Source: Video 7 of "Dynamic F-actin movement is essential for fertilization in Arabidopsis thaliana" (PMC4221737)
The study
The authors use live imaging, transgenes and inhibitors to study the cytoskeleton of the female gametes (egg cell and central cell) of the flowering plant Arabidopsis thaliana, and how the sperm nucleus reaches the female nucleus after gamete fusion.

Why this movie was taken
It is part of a drug test of whether the motor protein myosin has a role in F-actin behaviour in the central cell. It shows a mature wild-type central cell in an ovule dissected 2 days after emasculation (no pollination) and placed in medium with the myosin inhibitor N-ethylmaleimide (NEM, 0.35 mM). The time between adding NEM and the first frame is not stated. Single panel, greyscale: white is Lifeact-Venus, an F-actin marker expressed from the central cell-specific FWA promoter. Spinning disk confocal; the methods give 7–10 z-planes 1–1.5 µm apart for time-lapses. Images every 30 s; printed clock 00:00 to 15:00 (min:s). No scale bar; cell ends and nucleus are not labelled.

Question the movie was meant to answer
How does F-actin in the central cell behave over time when NEM is present?

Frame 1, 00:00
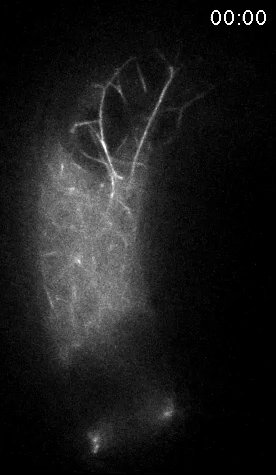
The central cell is the large, vacuolated female gamete beside the egg; after fusing with a sperm cell, it founds the endosperm. Plant gametes lack centrosomes, and in Arabidopsis the sperm nucleus depends on F-actin rather than microtubules to reach the female nucleus. From other work, the central cell's actin meshwork moves continually inward from the periphery toward its nucleus, even before fertilization (PMC6491811). Myosins could drive that flow by sliding or pulling cables, alongside actin assembly and turnover. NEM tests this by alkylating cysteines and so blocking myosin, although it also hits many other proteins.

At the start of filming, the drug-exposed cell still has assembled F-actin. Lifeact-Venus marks long, probably bundled cables that fork and cross the dark space at one end of the cell, probably the large vacuole at the chalazal end. They converge on a hazier region with short filaments and a faint mesh, where unbound reporter and out-of-focus actin probably add to the glow. Two bright patches at the opposite end sit where other central cells of this study show actin at the micropylar rim, so the dark space between them and the haze is probably the unlabelled egg apparatus. The nucleus cannot be placed with confidence. NEM has therefore not abolished the cables, but one frame cannot show whether they move, and how long the drug has acted is unknown.

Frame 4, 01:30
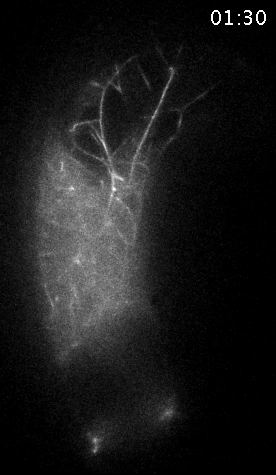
The main actin cables barely move over these 90 seconds, so the drug-exposed cell shows no clear inward transport of this network. The long cables keep their courses and forks, and the two accumulations at the micropylar end hold their places. In the study's untreated cell, filmed at the same interval, cables in the equivalent region visibly shift and rearrange within 90 seconds, so this stillness is not just slow baseline movement, although general NEM toxicity remains possible.

The network is not entirely frozen. The main cable's thickest stretch loses roughly a third of its signal relative to the cytoplasm, while the right-hand cable does not dim, so this is a local change. Filaments may be leaving the bundle or disassembling, or part of the bundle may be slipping out of the imaged planes. A compact bright spot appears by 01:00 on the same cable, just below its fork, and persists, perhaps through local bundling or overlap of filaments. The side loop's returning arm becomes traceable back to the bend, and a thin outer branch becomes clearer. Actin assembly or bundling could explain these gains, as could filaments drifting into the imaged planes.

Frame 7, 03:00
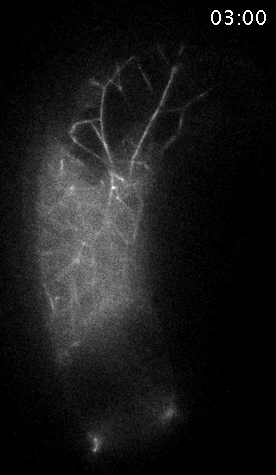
The drug-treated central cell keeps its actin scaffold almost in place for a second 90 seconds, while finer actin is still being rearranged around it. Both long cables hold their courses and meeting region, and the two accumulations near the opposite end stay put, so there is still no inward transport of the network. The compact spot below the fork also persists without travelling along its cable, which suggests a stable crossing or bundle rather than moving cargo.

The clearest change is beside the main cable. Two fine parallel strands run from the side loop to the cable until 02:30; by 03:00 the outer one is gone from its place and a single, brighter strand remains. Zippering of the two into one bundle would explain both the loss and the gain, and needs no transport of the scaffold, though a shift in depth could look similar. The side loop's returning arm also straightens and brightens near the bend while its far end fades, perhaps as filaments bundle or come under tension.

In the hazy cytoplasm, a faint oblique strand becomes traceable by 03:00 between the base of the main cable and a pre-existing bright focus. Filament assembly or bundling could produce it, though a strand moving into the imaged planes would look similar. Some actin remodelling therefore probably continues in NEM, which argues against a completely fixed or dead cytoskeleton.

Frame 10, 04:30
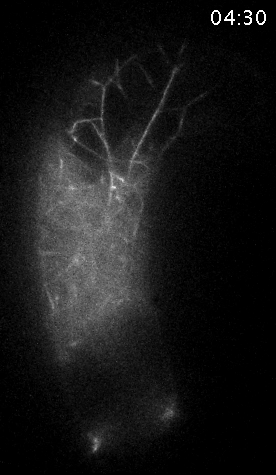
The central cell keeps its cable scaffold in place, but fine filaments around it are lost, so in NEM actin turnover seems to continue without inward flow. The oblique strand seen at 03:00 is mostly gone by 03:30, while the bright focus at its far end stays put. A second fine filament, running from just below the compact spot toward the nearby cell edge, fades more gradually, leaving only a short stub by 04:30. A third, which spanned from the main cable to the right-hand cable, also fades between the two by 04:30, leaving its curved outer part. Disassembly or severing, perhaps by ADF/cofilin-type proteins, would explain this without myosin. Filaments slipping out of the imaged planes remain possible, though steady neighbours argue against a general focus change.

The side loop stays anchored as its returning arm dims and a small bright spot sharpens near its bend, which weakens my earlier suggestion of progressive bundling or tension there. From 03:30 a faint short strand also links this bend to the edge of the cytoplasm. The long cables' courses, the compact spot and the distant accumulations hold position, perhaps because bundling protects them from turnover.

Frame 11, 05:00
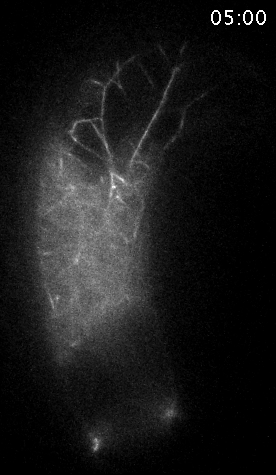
The central cell still shows no inward transport of its cable scaffold, but fine actin now appears to be gained in one place and lost in another, as expected if filaments turn over without the network being carried along. Just below the compact spot, the filament that had faded to a stub by 04:30 is traceable further toward the nearby cell edge, with a brighter point near its base, and the main cable's lower tail also looks slightly longer. Meanwhile, a short filament reaching inward from the opposite cell edge shrinks to a stub. Local assembly and severing could do both without myosin.

The partial return weakens my reading of that filament's fading as simple disassembly: it may have regrown on a remnant, or shifted out of the imaged planes and back. These are single 30 s changes in faint filaments, so they need to persist. The long cables, side loop and distant accumulations remain anchored.

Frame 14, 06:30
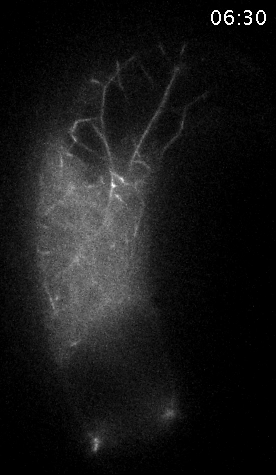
The drug-treated central cell is now remodelling one of its larger strands, although the scaffold as a whole still does not flow inward. The side loop's returning arm reached the base of the main cable at 05:00. It thins by 05:30, and by 06:00 its base end is no longer traceable, leaving a segment that ends partway in the dark space at 06:30. Severing or end-on disassembly would explain this, although that end may have tilted out of the imaged planes. The short strand linking the loop's bend to the cytoplasm edge, present since 03:30, is still there and may help hold the bend in place.

Both long cables keep their courses but lose roughly a fifth to a third of their signal relative to the cytoplasm since 05:00, while the thin outer branch beside them does not dim. Uniform bleaching would not separate neighbours like this, so either filaments are leaving the cables or the cables are slipping out of the imaged planes. A short second strand appears beside the base of the right-hand cable by 06:30, forming a small triangle with the curved filament there.

The filament below the compact spot remains a short piece, so the regrowth I suggested at 05:00 did not continue. The oblique strand toward the central focus briefly reappears at 05:30, which makes focal movement a stronger alternative to its earlier disassembly.

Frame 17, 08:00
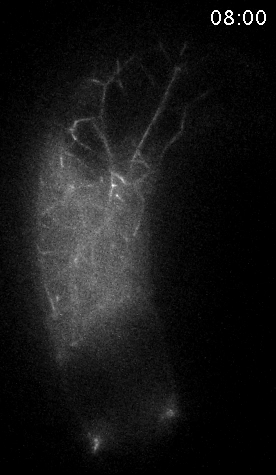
The drug-treated central cell holds its cable scaffold in place while actin is still lost locally, so remodelling continues without bulk inward flow. The side loop's returning arm, already detached from the main cable's base, is now traceable only part of the way from the bend, while the bend itself stays bright and anchored. Its free end lies only slightly closer to the bend than at 06:30, so any further disassembly is slow, and the end could simply be tilting out of the imaged planes. The strand linking the bend to the cytoplasm edge is faint by 08:00.

The main cable's route is changing. Its original stretch just below the side loop's attachment is now barely traceable, so the continuous path from the cable base runs through the strand that joins the side loop. Loss of filaments from one of two neighbouring bundles would reroute the cable without moving it. Both long cables dim a little further while the outer branch holds its brightness, so bleaching alone is unlikely.

The filament below the compact spot contracts to a bright point with a short tail, while the stub at the opposite cell edge becomes slightly longer and joins an edge filament, perhaps by local assembly.

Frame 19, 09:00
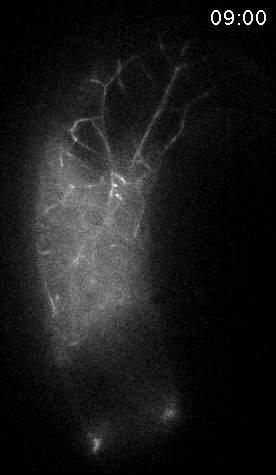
The central cell keeps its cable scaffold anchored for another minute, while fine actin in the cytoplasm is still rearranged locally, so remodelling continues in NEM without visible inward transport. A faint strand running from a bright junction in the cytoplasm to the cell edge grows clearer through 08:30 and 09:00, with its ends in place. On the junction's other side, a beaded bridge now runs to the cable meeting region, so the junction ties the cables to the cell edge. The central focus also resolves into a short oblique filament by 09:00. Filament assembly or bundling on existing actin could explain these gains, as could a slight focal shift, since the structures were already faintly present.

Loss occurs alongside this: the edge stub that had lengthened by 08:00 is short again by 08:30 and stays so, suggesting repeated growth and shrinkage or severing. The short piece below the compact spot thickens again without travelling.

The side loop's free arm no longer recedes and is traceable slightly further, which weakens my reading of steady disassembly from its end and favours tilting in and out of the imaged planes.

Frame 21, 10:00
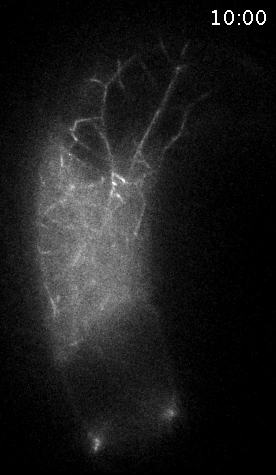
The central cell still holds its actin scaffold in place, ten minutes into filming in NEM, and only fine filaments in the cytoplasm change. Both long cables, the side loop's bend and the two distant accumulations keep their positions, so there is still no sign of transport toward the cell interior.

The main cable's lower tail is traceable obliquely toward the central focus at 09:30, along roughly the path of the strand seen at 03:00 and 05:30, but is faint again by 10:00. Its repeated return along one route suggests a persisting thin filament moving in and out of the imaged planes more than repeated disassembly and regrowth. The junction's strand breaks up at 09:30, leaving mainly its outer part, yet by 10:00 it is traceable again from the junction to the cell edge. Such a quick return along the same path also favours a filament shifting in depth over severing and regrowth. The central filament loses its bright focus and becomes a longer, more diffuse oblique streak, so its sharpening at 09:00 did not last.

The short piece below the compact spot persists without travelling. Fine actin turnover in NEM therefore remains plausible, but this minute adds little firm evidence for it.

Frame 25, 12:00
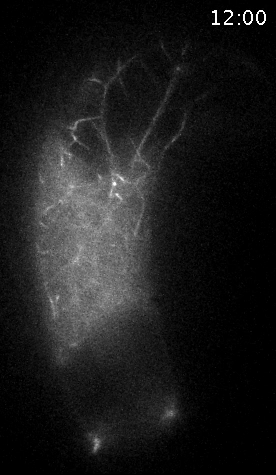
The central cell's cable scaffold stays anchored through 12 minutes, while a thin connection between cables is lost and actin concentrates at an existing node. The long cables, the side loop's bend and the two distant accumulations hold their places, so there is still no inward transport, although both long cables are now far fainter than at the start.

A fine strand bridging the junction to the cable meeting region is traceable through 11:00, then fades by 12:00, leaving a short stub near the meeting region. The junction's strand to the cell edge persists in its outer part, so the loss looks local, consistent with severing or disassembly that needs no myosin. Tilting out of the imaged planes could also contribute.

On the main cable, the compact spot turns from a short streak into a rounder, brighter point by 11:30 without travelling. Filaments there may be bundling or coiling, or turning end-on to the view. The central filament sharpens again, but such changes have come and gone before.

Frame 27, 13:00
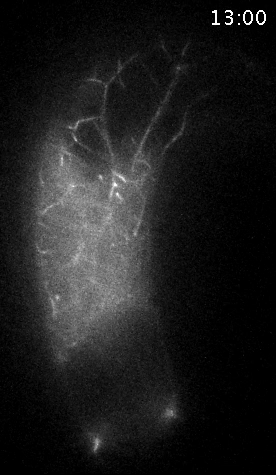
The drug-treated central cell still holds its cables in place, and the actin that had seemed to concentrate on the main cable relaxes into its earlier form. The compact spot, round at 12:00, lengthens by 12:30 and by 13:00 looks continuous with the cable's lower tail, without travelling. This reversal within a minute weakens my reading of progressive bundling or coiling there; a filament tilting in place, or a small focal shift, fits better.

The junction's strand to the cell edge now reads as a straighter, more continuous line, where its outer part was hooked at 12:00. Tension or local filament addition could straighten it, but it is a single faint change in a strand that has come and gone before. The thin bridge to the cable meeting region has not clearly re-formed, so its loss persists so far.

The long cables, the side loop's bend and both distant accumulations do not move inward. Local wobbling without net transport is consistent with lost myosin activity, though general NEM toxicity could look the same.

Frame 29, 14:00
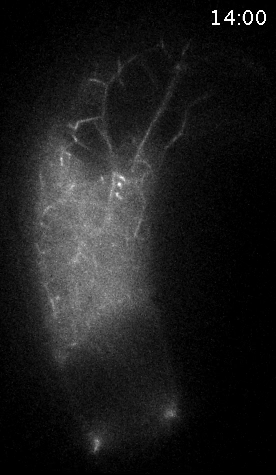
The drug-treated central cell keeps its long cables, side loop and distant accumulations anchored, while its fine actin again shifts locally without a shared inward direction. The compact spot, attached to the main cable until 13:00, moves sideways off it by 13:30, rounds up, and stays beside the cable at 14:00, with a dark gap between them. As it leaves, the cable's lower tail becomes a clearer straight line. A short filament or bundle that lay along or across the cable has probably pivoted or come loose, which suits the tilting I suggested better than steady bundling. The shift is only a few times the cable's width, goes across the cable rather than along it, and is not shared by the streak below, so it is not transport of the network.

The junction's strand, continuous to the cell edge at 13:00, weakens near the junction by 13:30. By 14:00 only a curved outer piece and a short streak at the junction remain clear, so the straightening I noted did not last. Severing or disassembly of its middle could explain this, but so could the strand bowing out of the imaged planes.

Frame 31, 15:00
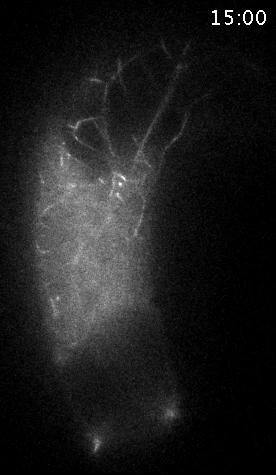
The central cell ends 15 minutes of filming with its scaffold still anchored and its fine actin still shifting, so remodelling without net inward flow is the consistent pattern in NEM. Landmarks have crept by at most about 2% of the cell's visible length. In the study's untreated cell, chalazal cables move about 0.5% of its length every 30 s, on average toward the region where the nucleus probably lies.

The main cable's lower tail, a long straight line at 14:00, is traceable only as far as the streak below the compact spot by 14:30 and stays short. Severing could remove the distal part that quickly, but this tail has come and gone before. The side loop's returning arm becomes a smoother, more continuous curve, and the filament at the right-hand cable's base again reads as a line crossing it, as at 12:00, so filaments can still bend and pivot locally. The bridge from the junction toward the cable meeting region is faintly traceable again, weakening my reading of its loss at 12:00 as severing.

The long cables have lost about 60–80% of their signal relative to the cytoplasm since 00:00, so staying in place has not meant staying unchanged.

The movie fits a role for myosin in moving the meshwork, with actin turnover probably persisting. It cannot separate myosin loss from NEM's other targets or general toxicity; that needs a more specific block of myosin.

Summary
The central cell carries a meshwork of F-actin cables and finer filaments. From other work, this meshwork normally flows inward from the periphery toward the nucleus, and F-actin later guides the sperm nucleus (PMC6491811). Here, in NEM, the two long cables, the side loop's bend and two accumulations at the micropylar end stay nearly in place from 00:00 to 15:00, creeping by at most about 2% of the cell's length. The scaffold is still remodelled where it stands. Two fine strands beside the main cable become one brighter strand by 03:00, and this strand becomes the cable's main route as the original stretch fades by 08:00. Both long cables lose about 60–80% of their signal relative to the cytoplasm, while a thin outer branch becomes clearer within the first minutes and stays so. The side loop's returning arm detaches from the main cable's base around 06:00 and then keeps a short free end. A compact spot on the main cable pulls sideways off it at 13:00–13:30. Assembly, severing and bundling could explain these changes, but several faint strands vanished and returned, so movement through the imaged planes probably contributes. Display brightness is rescaled during the movie, so only comparisons between neighbouring structures are safe.

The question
In NEM, the central cell keeps assembled F-actin cables, but they show no sustained inward movement over 15 minutes. Comparing 00:00, 04:30, 08:00, 12:00 and 15:00 shows this best: the long cables, side-loop bend and distant accumulations remain recognisable near their starting places, while fine filaments shift locally. In the study's untreated cell at the same interval, chalazal cables move by about 0.5% of the cell's length every 30 s, mostly toward the region where the nucleus probably lies, and are rearranged within 3 minutes. The cell in BDM, another myosin inhibitor, is also nearly still. The movie answers the descriptive question clearly for the position of the large cables and only partly for fine actin, where turnover and focal movement are hard to separate. It supports a role for myosin only in part: there is one cell and no pre-drug sequence, the nucleus is unmarked, and NEM hits many proteins besides myosin.

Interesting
1. The long cables fade without moving, most strongly the main cable, while the outer branch, the side loop's bend and the micropylar accumulations keep most of their signal or gain. Filaments may leave cables that myosin no longer moves or renews, but bleaching and slow drift in depth could contribute, and actin contrast also falls by about 40% in the untreated cell. Confidence is high for the uneven fading and low for the cause. Denser z-stacks, photobleaching recovery, and low-dose latrunculin or jasplakinolide could test it.

2. A filament at the cell edge, nearly straight at 00:00, is hooked at 08:00 and 15:00 while its edge end stays nearby. Lost myosin tension could let it bend, but a new filament joining it would look similar. Confidence is low to moderate. Curvature could be tracked before and after NEM, and in cells expressing dominant-negative myosin.

3. The two distant accumulations persist for 15 minutes while fine actin changes. They lie where this study's fertilization movie shows an actin ring at the micropylar rim of the central cell, so they are probably that rim seen in section. Their persistence is clear; whether they anchor the meshwork is a guess. Membrane and nuclear markers would place them, and photobleaching would show whether their actin exchanges.

